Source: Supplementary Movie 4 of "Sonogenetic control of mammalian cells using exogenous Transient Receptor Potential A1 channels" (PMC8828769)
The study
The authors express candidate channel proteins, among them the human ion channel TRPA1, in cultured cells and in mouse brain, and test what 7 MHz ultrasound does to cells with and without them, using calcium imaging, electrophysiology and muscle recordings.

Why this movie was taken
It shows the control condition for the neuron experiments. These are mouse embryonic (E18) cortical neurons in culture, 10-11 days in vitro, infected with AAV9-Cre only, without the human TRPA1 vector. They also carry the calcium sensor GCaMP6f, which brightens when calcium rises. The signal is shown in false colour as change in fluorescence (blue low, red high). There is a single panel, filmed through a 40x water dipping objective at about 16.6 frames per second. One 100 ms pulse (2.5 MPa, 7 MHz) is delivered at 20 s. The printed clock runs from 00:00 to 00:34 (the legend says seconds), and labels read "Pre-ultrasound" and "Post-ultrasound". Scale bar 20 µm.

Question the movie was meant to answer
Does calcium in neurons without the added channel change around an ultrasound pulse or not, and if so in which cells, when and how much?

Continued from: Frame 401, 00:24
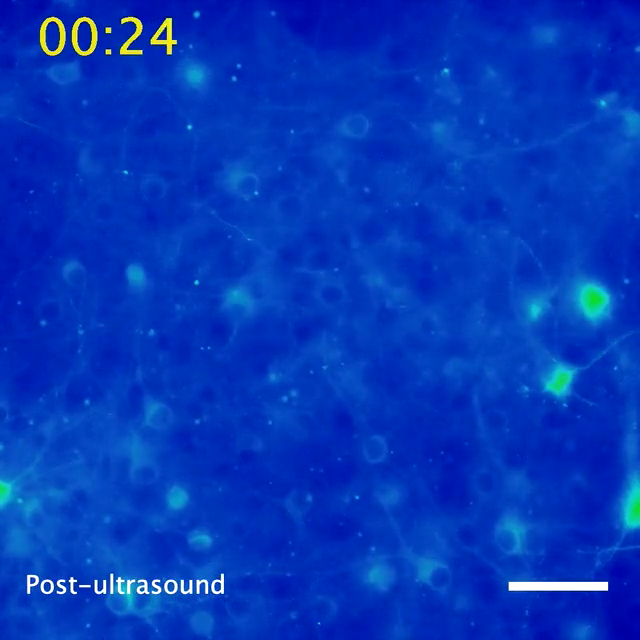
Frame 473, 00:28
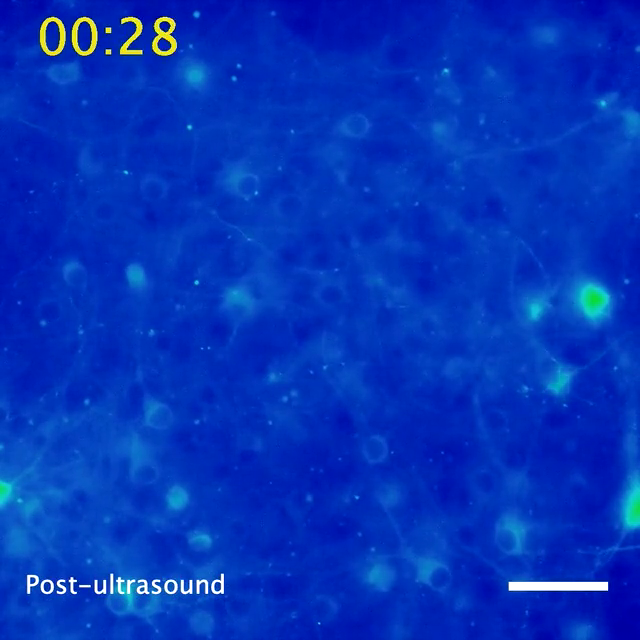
The one strongly active neuron after the pulse, the soma below the round cell, has nearly finished clearing its calcium, though it keeps firing a little on the way down. Its GCaMP6f signal falls over these four seconds, interrupted by two small upward steps at about 25.0 and 26.7 s, to a weak glow like the one it settled to before the pulse. Its long process thins to a trace and its short lower branches fade.

This tail outlasts the roughly one-second fade expected after brief firing, and the small steps show one reason: a few later spikes probably added calcium while pumps and sodium-calcium exchange removed the larger load. Such firing five to seven seconds after a 100 ms pulse is more easily explained by spontaneous excitability than by direct gating.

The filled soma near the scale bar also rises weakly near 26.5 s, as it did several times before the pulse. The rest of the field only drifts down slowly, bright and silent cells together, so that drift is probably optical or bleaching. Eight seconds after the pulse, no neuron has taken over, and the pre-pulse burst recruited more cells than anything since.

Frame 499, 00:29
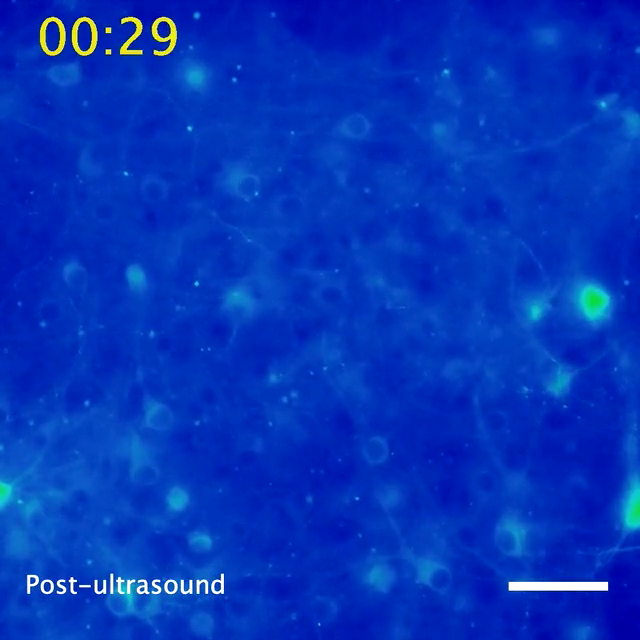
The network is at rest again between eight and ten seconds after the pulse, with only faint activity in single cells. The soma below the round cell slips further with no clear upward step, so pumps are probably removing the last of its load. Near 28.5 s the ring-shaped soma just above the scale bar and the small soma beside the round cell rise very weakly, close to the detection limit. The former made similar faint rises before the pulse, so one or a few spontaneous spikes are the likeliest cause.

The tapering neuron stays faint, and both edge cells and most ring-shaped somata show no transient. At the end of the interval the whole culture shifts by less than 0.2 µm, which changes the look of edges and fine spots but is not calcium.

A delayed, pulse-triggered network burst therefore has not appeared so far. Spontaneous bursts may be many seconds apart in such cultures, and only one large multi-cell burst has been seen here, so this quiet shows neither that ultrasound suppressed firing nor that the network has lost its ability to burst.

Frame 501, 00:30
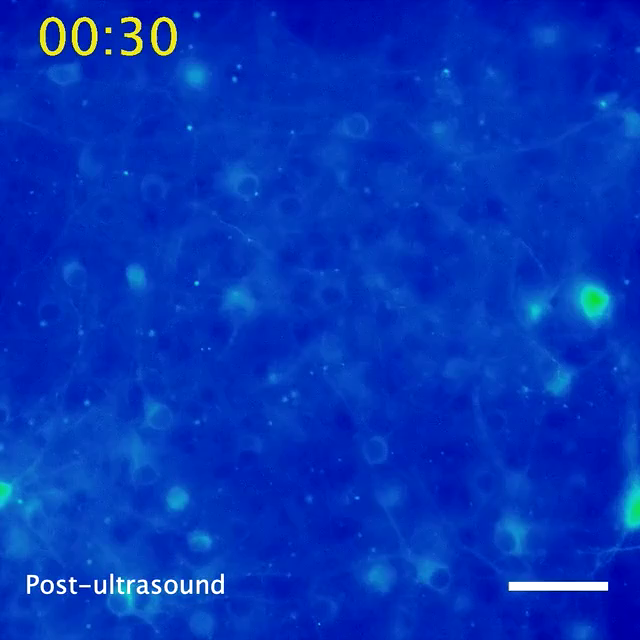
The neurons stay at rest about ten seconds after the pulse, with no soma or neurite loading calcium over this interval of roughly a tenth of a second. The soma below the round cell keeps its weak glow, and the tapering neuron, both edge cells and the ring-shaped somata show no calcium rise.

In the last frame, the haze and the texture of several neurites change very slightly and all at once, in cells with no visible link, while the overall GCaMP6f level stays the same. Synchronous calcium entry is therefore unlikely, and a video-encoding refresh on top of the recent small movement of the culture fits better.

This change does not resemble the lift at 00:20, which raised the level of most of the field, was graded across it and lasted for seconds. It therefore says little about that lift, although it does show that slight texture changes can arise without ultrasound.

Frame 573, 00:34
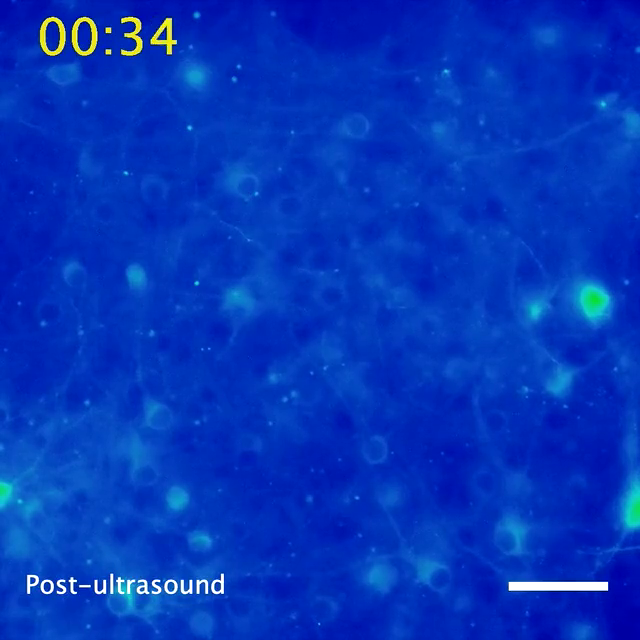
The network remains at rest to about 14 s after the pulse, with only faint activity in single cells. The soma below the round cell first settles to its lowest level, so clearance of its earlier load is probably complete, then rises slightly near 34.1 s. A very weak rise also appears in the central ring-shaped soma near 33.7 s. These small events, long after the pulse, resemble the sparse transients seen before it and probably reflect one or a few spontaneous spikes. The tapering neuron and most ring-shaped somata stay level.

The burst before the pulse showed that these neurons can fire and that GCaMP6f reports it, so a failed sensor does not explain the lack of a widespread response. Without human TRPA1, the pulse was followed by no widespread, cell-shaped calcium rise across this field. One neuron rose soon after the pulse, but it had fired before and rose in waves, so spontaneous firing is at least as likely as a native response to ultrasound. A single pulse cannot separate the two or exclude calcium signals below detection, and this panel alone cannot confirm the pressure that reached the cells.

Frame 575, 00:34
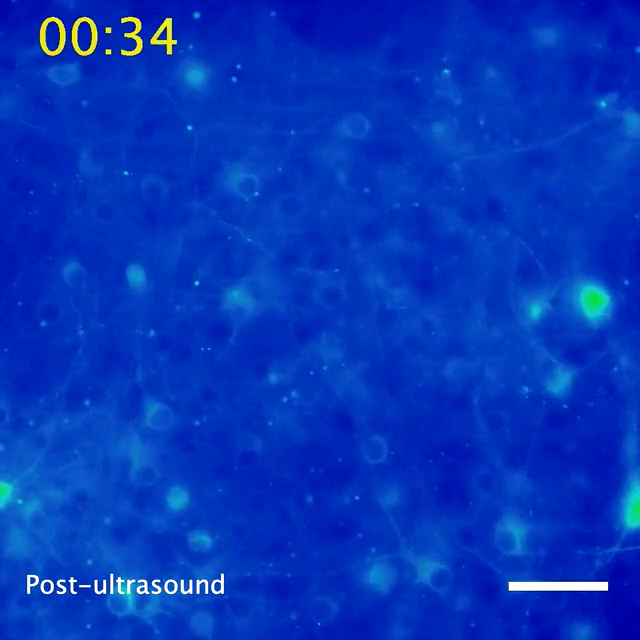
The neurons do not visibly change in the movie's last tenth of a second or so: no soma or neurite newly loads calcium. The soma below the round cell keeps the slightly raised GCaMP6f level it reached just before, and the tapering neuron, both edge cells and the ring-shaped somata hold theirs. Faint differences in neurite texture are no larger than those between neighbouring frames. Calcium entry and removal are probably close to balance in most cells, though so short a stretch adds little to the quiet already seen.

The cell below the round one ends the movie still occasionally active, which fits a neuron that fires on its own. Whether its larger rise after 20 s followed the ultrasound remains unresolved. Repeated pulses would be needed to tell whether that cell follows ultrasound or simply fires spontaneously.

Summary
These cultured cortical neurons keep resting calcium low and let it in when they spike, probably through voltage-gated channels and synaptic NMDA receptors. Pumps and exchangers then remove it. GCaMP6f reports the balance, with a lag.

Until 00:12 the network was quiet apart from small single-cell transients, for example in the edge cell near the label at 5.6 s and repeatedly in a filled soma near the scale bar. A subset then fired a spontaneous burst: both edge cells, the tapering neuron, somata beyond the label and the soma below the round cell. The opposite edge cell peaked first, at about 12.7 s. The beaded dendrite, the soma below the round cell and a long distant neurite peaked between about 13.1 and 13.6 s. Shared synaptic excitation probably linked them, although no connections are visible. Most ring-shaped somata stayed quiet.

Calcium cleared by 00:17. At 18 s the soma below the round cell and the filled soma fired weakly again. After the pulse at 20 s the soma below the round cell rose in two waves, peaking at about 21.3 and 23.2 s. Near 00:23 the tapering neuron, both edge cells and a soma beyond the label rose weakly. The active soma cleared over 00:24–00:28 with two small further rises, and only faint single-cell activity followed.

The whole field also stepped up at 00:04 and down at 00:19, equally in cells and gaps, so these steps are optical or display changes and not calcium.

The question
Partly answered. Most neurons without human TRPA1 showed no clear cell-shaped calcium rise after the pulse. In the companion movie of neurons with the channel, almost the whole field rises strongly within about 1.5 s. The exception here is the soma below the round cell, which began to rise about 0.3 s after the pulse and nearly reached its burst level at 00:23. A few other burst members rose only weakly, about three seconds after the pulse.

The larger, multi-cell rise came before ultrasound, and the active soma had fired both in it and at 18 s, so spontaneous firing explains its later rise at least as well. Its delay would also suit a native response: cortical neurons without added channels responded to 300 kHz ultrasound after about 0.2 s in another study (PMC8789820). One pulse cannot settle the cause. The display has no numerical scale, so amounts can be compared only roughly.

At the pulse itself, the two edge cells changed in opposite directions for about 0.1 s and the field then lifted diffusely for seconds. Movement and a focus change fit best, but a weak, out-of-focus calcium component cannot be excluded. The HEK-cell control movie shows no such lift.

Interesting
The burst recruited only a minority of cells. The quiet somata may receive weak input, be strongly inhibited, be immature or not be neurons, or their spikes may go undetected. I am confident of the selectivity but not its cause. Patch recording with imaging, GABA-A block and cell-type staining would help separate these.

The soma below the round cell fired in the burst, at 18 s, in two large waves after the pulse and weakly until the end. It may be unusually excitable, receive private input or be natively ultrasound-sensitive as well. The waves are clear; their cause is open. Many randomly timed real and sham pulses, with and without synaptic blockers, would test this.

The round cell kept a high signal with no transient of its own, whereas the equally conspicuous edge cell near the label fired both alone and in the burst. The round cell may be calcium-overloaded or dying, and the edge cell merely rich in sensor. This is a moderately confident guess; a ratiometric calcium dye and a viability stain would test it.

